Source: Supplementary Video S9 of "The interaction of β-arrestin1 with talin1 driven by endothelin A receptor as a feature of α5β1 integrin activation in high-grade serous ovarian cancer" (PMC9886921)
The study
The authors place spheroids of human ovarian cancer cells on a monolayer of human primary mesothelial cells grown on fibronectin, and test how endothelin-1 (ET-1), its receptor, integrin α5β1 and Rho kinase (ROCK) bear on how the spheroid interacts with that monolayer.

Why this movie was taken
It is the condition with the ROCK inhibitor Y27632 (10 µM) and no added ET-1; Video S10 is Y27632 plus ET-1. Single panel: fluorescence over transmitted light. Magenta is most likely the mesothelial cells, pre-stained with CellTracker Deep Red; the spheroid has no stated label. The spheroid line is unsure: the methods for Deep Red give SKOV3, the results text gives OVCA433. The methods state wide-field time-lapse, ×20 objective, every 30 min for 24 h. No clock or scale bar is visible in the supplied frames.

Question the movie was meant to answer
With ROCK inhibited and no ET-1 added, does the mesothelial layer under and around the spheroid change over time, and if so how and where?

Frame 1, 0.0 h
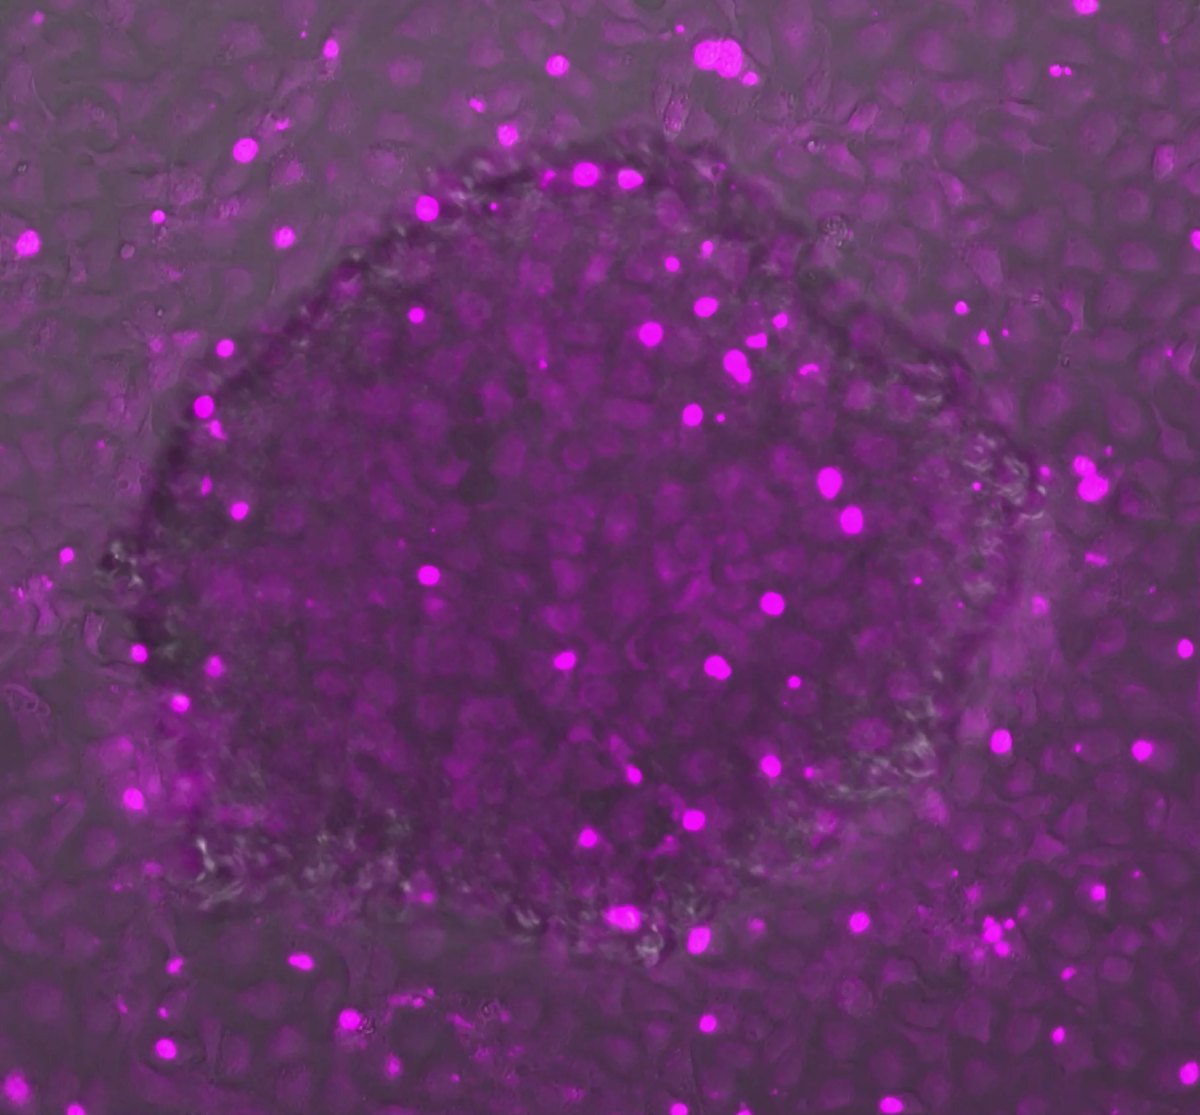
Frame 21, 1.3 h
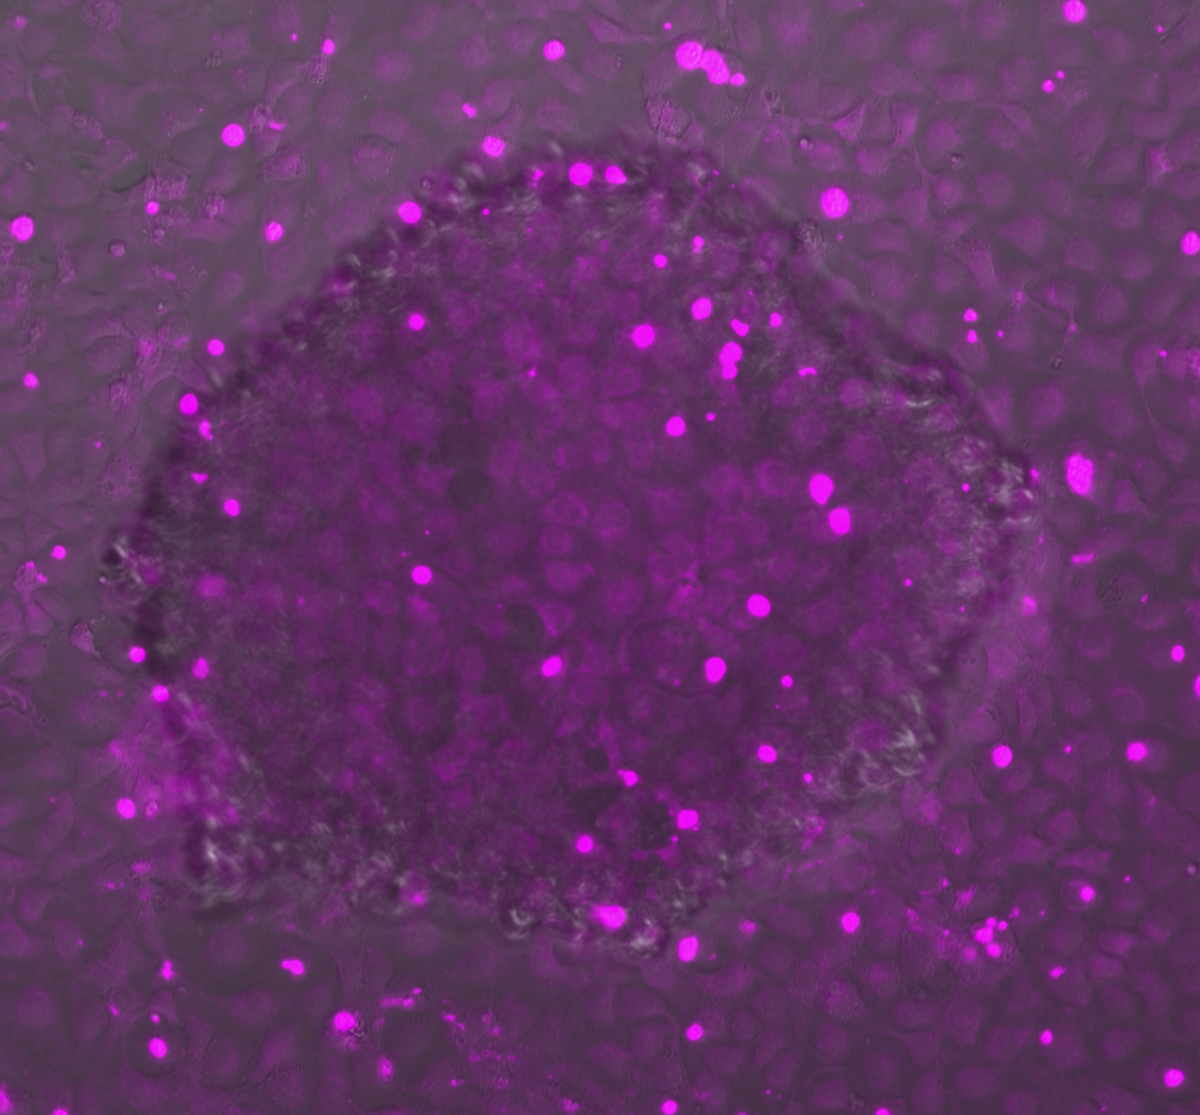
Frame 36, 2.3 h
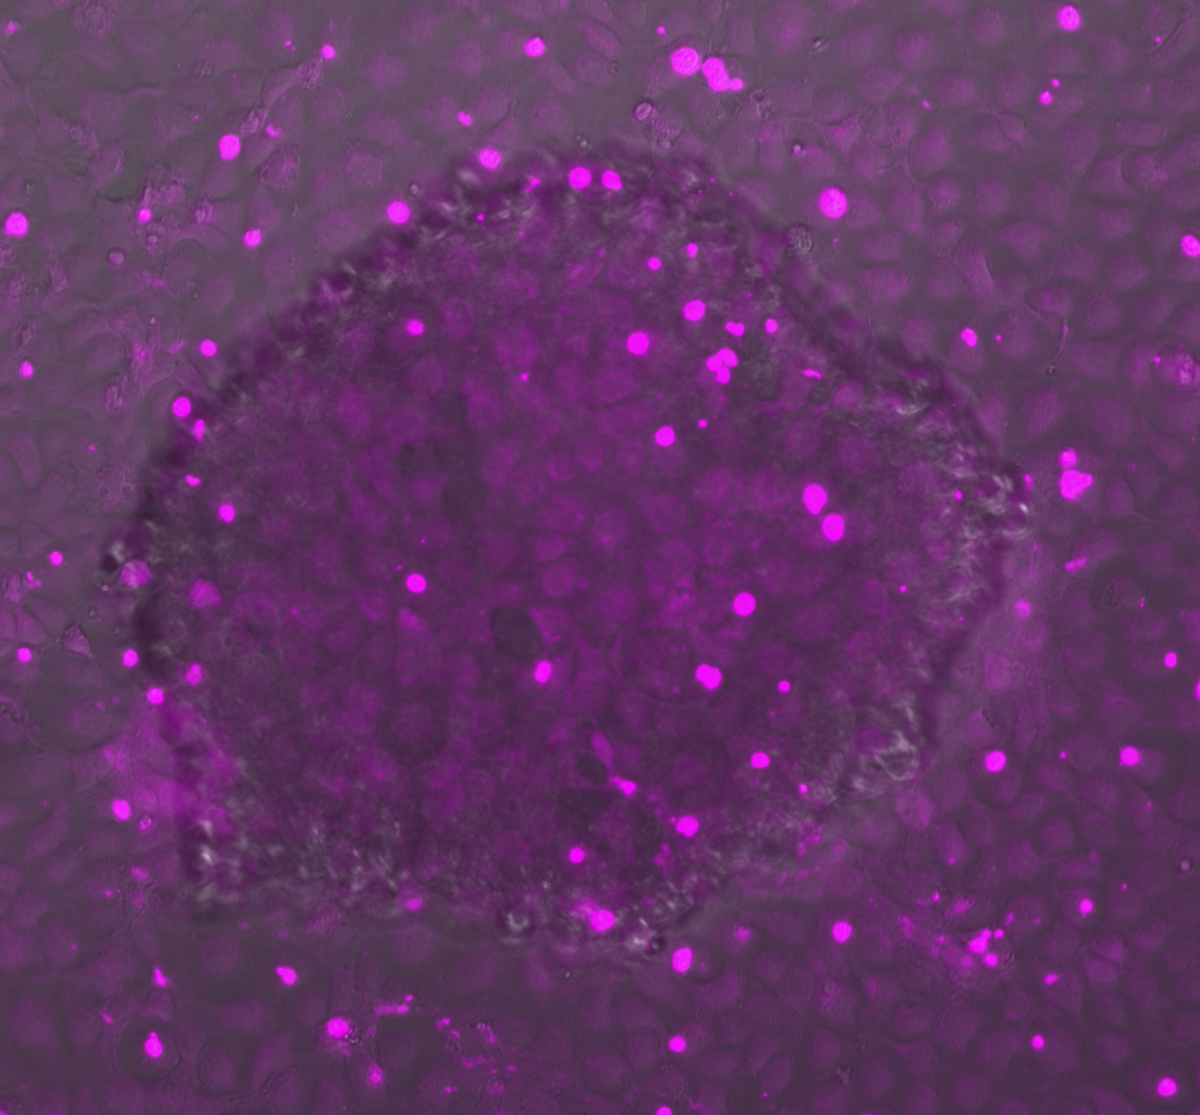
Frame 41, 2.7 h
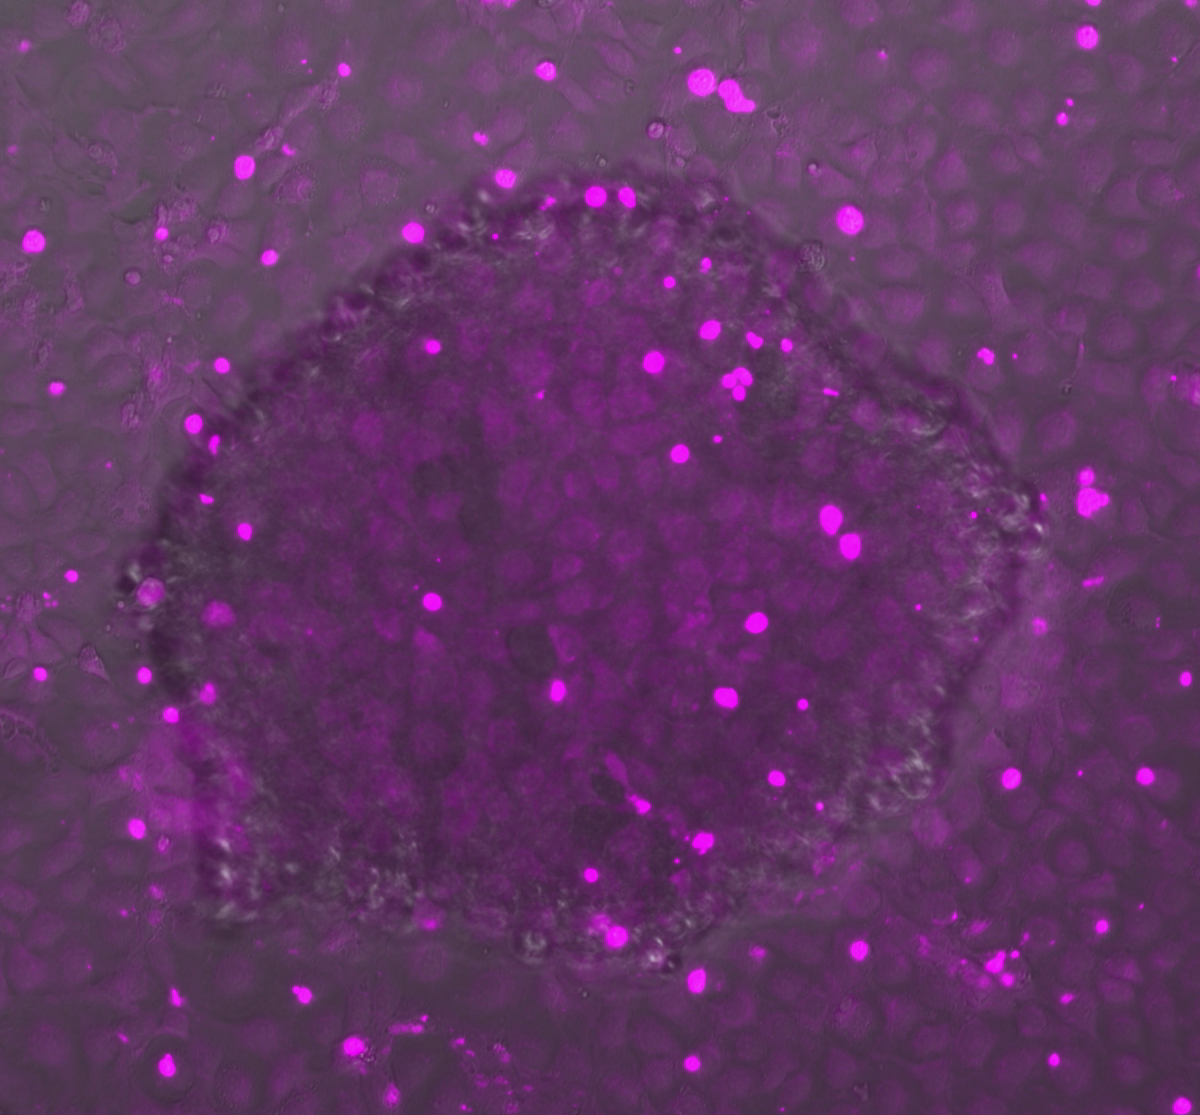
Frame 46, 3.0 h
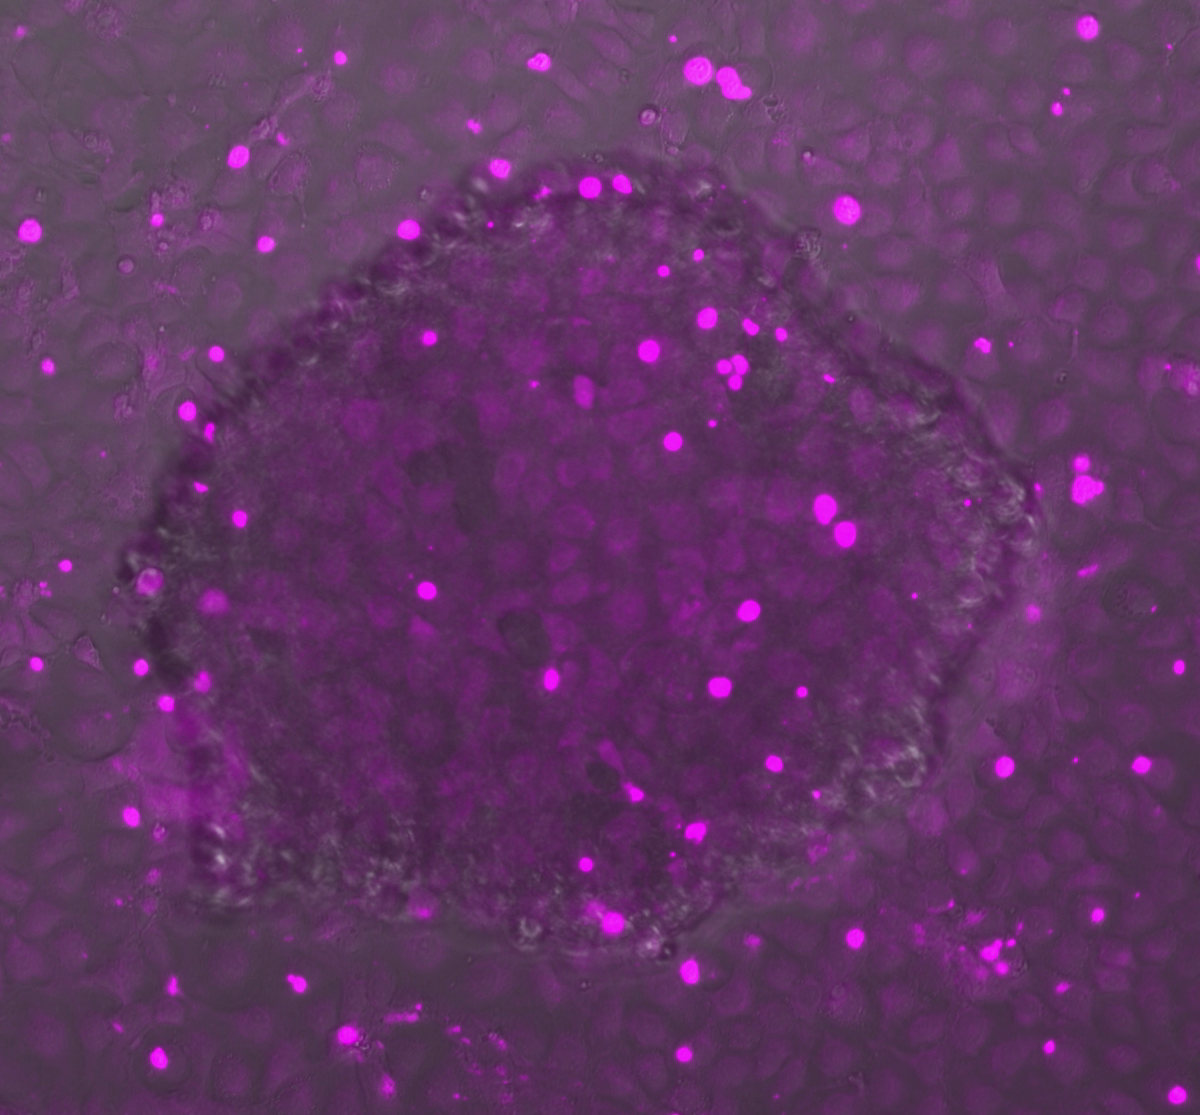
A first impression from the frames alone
Gaps in one footprint have opposite fates with ROCK inhibited. Seen: the left-central gap, present at 0 h, merges with its satellite and grows about sevenfold by my earlier estimate. The central gap opens by 0.8 h, reaches nearly one cell, and is closed to a slit by about 7.5 h as neighbours spread across it. Both sit under the same spheroid in the same drug. Inference: mesothelial cells can reseal small holes with ROCK inhibited, so gap persistence may depend on initial size or on tumour cells occupying the matrix. A size threshold for closing would be a simple way for scattered small defects to become clearance.

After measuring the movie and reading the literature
One gap grows, another gets mostly covered
Under one tumour spheroid with Rho kinase blocked, one hole in the mesothelial layer grew several-fold while 1 of 7 followed holes was mostly covered over, reopened and was covered again without sealing for good, and size does not explain it because two smaller holes in the same movie grew.

What could not be tested comes first. No movie supplied has a tumour-cell label, basal sections, or a spheroid-free field in the drug. So what fills a gap, why it closes, and whether ROCK matters are all untested.

What is seen is narrower than the first reader's account. After magenta was separated and drift removed, seven gaps under this one spheroid were followed. Three grew by measurement, one was mostly covered, one shrank inside a wider disrupted area, one nearly closed and then re-expanded, and one stayed open by eye. The left gap rose from 2,255 to 16,969 px²; other thresholds give about three- to fivefold. The central gap was absent at 0 h, reached 1,741 px² at 2.8 h, fell to 237 at 5.5 h, reopened to 833 at 6.8 h, and was 210-370 px² from about 8.5 to 10.8 h. It was not sealed for good: the same threshold gives 726 px² at 12.8 h, though dim borders mix in by then. Focus was steady. Hours may be 1.5 times longer if the stated interval holds.

Initial size does not set fate here. Gaps first measured at 160 and about 320 px² grew, one at 607 px² was mostly covered, and one at 2,255 px² grew. In the control, 3 of 3 measured gaps grew, two of them from 73 px², although all fell from their peaks late.

The central site also holds an oval patch, bright in transmitted light, that remains when label covers it. It beats sites of similar magenta contrast in most windows, and the left gap lacks it. Against it, it ranks at only 73% in the first window, other sites match or beat it in 7 of 9 windows, the strongest lies in a gap that stays open, and a second search never ranked it first. The overlay itself also darkens green where magenta is bright. It may be an unlabelled cell, a vacuole, or partly artefact.

The likeliest account is that neighbours spread over a cell-sized site for some hours while clustered defects merged. Closing by crawling with contractility reduced is known in epithelia (PMC4510701). What remains new is one partial, reversible covering in a mesothelial layer under a spheroid. It was found in 0 of 5 other movies. The source paper measures total dye-free area, and Supplementary Fig. 7A shows only 0 and 24 h. Labelled tumour cells and basal sections in several spheroids would decide it.

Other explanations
These concern what sat in the central site and can coexist with lateral covering, so they need not sum to 100%.

1. Unlabelled cell wedged into the layer and covered: about 25%. For: oval of cell size, absent from the left gap. Against: no tumour label, z section or nucleus; a similar bright spot sits in the upper-right gap that stays open, so a bright spot does not go with closing.

2. Large vacuole or fluid blister: about 25%. For: smooth oval; a magenta-rimmed vacuole-like body nearby; dark hole with bright rim in S7. Against: the gap is angular and extends beyond the oval at 3.5-4.8 h.

3. Size threshold for closing: about 5%. Against: two smaller gaps grew.

4. Artefact: about 5% for the magenta change (focus steady, change local); about 30-40% for the oval, because green falls where magenta is bright (r -0.7 to -0.8 inside the spheroid).

5. Unstained or dim mesothelial cell in the gap: about 10%. Floor equals that of the left gap, which cannot exclude a wholly unstained cell.

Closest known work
Nearest opened: PMC4510701 (keyword passages): epithelial gaps on fibronectin; with myosin II inhibited, crawling becomes dominant for closure. Same: gap closing with contractility reduced. Differs: MDCK cells, blebbistatin, made gaps, no tumour spheroid. Left as new: one partial, reversible covering in a human mesothelial layer under a spheroid, in a ROCK inhibitor.
PMC8337086 (keyword passages): topological defects change local mesothelial clearance. Same: local layer state matters. Differs: no single-gap fate.
PMC9886921: same movie; total clearance only.
Abstract openings only, not opened: PMC3053312 (crawling can close MDCK wounds without purse strings); PMC4266671 (melanoma cells intercalate into an endothelial layer); PMC5490010 (transient endothelial tunnels).

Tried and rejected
Size threshold: not supported, as smaller gaps grew. Whole-field threshold: failed outside the spheroid, where background is darker. Looser component tracking of the centre: unreliable after 7.5 h (components above 600,000 px²). Blob search for the transmitted-light object with magenta regressed out: centre raised but never the field maximum. Matched-contrast test: favours the oval in most windows but not the first, with higher or equal sites elsewhere in 7 of 9. Transmitted-light objects in the control gaps: none distinct by eye.

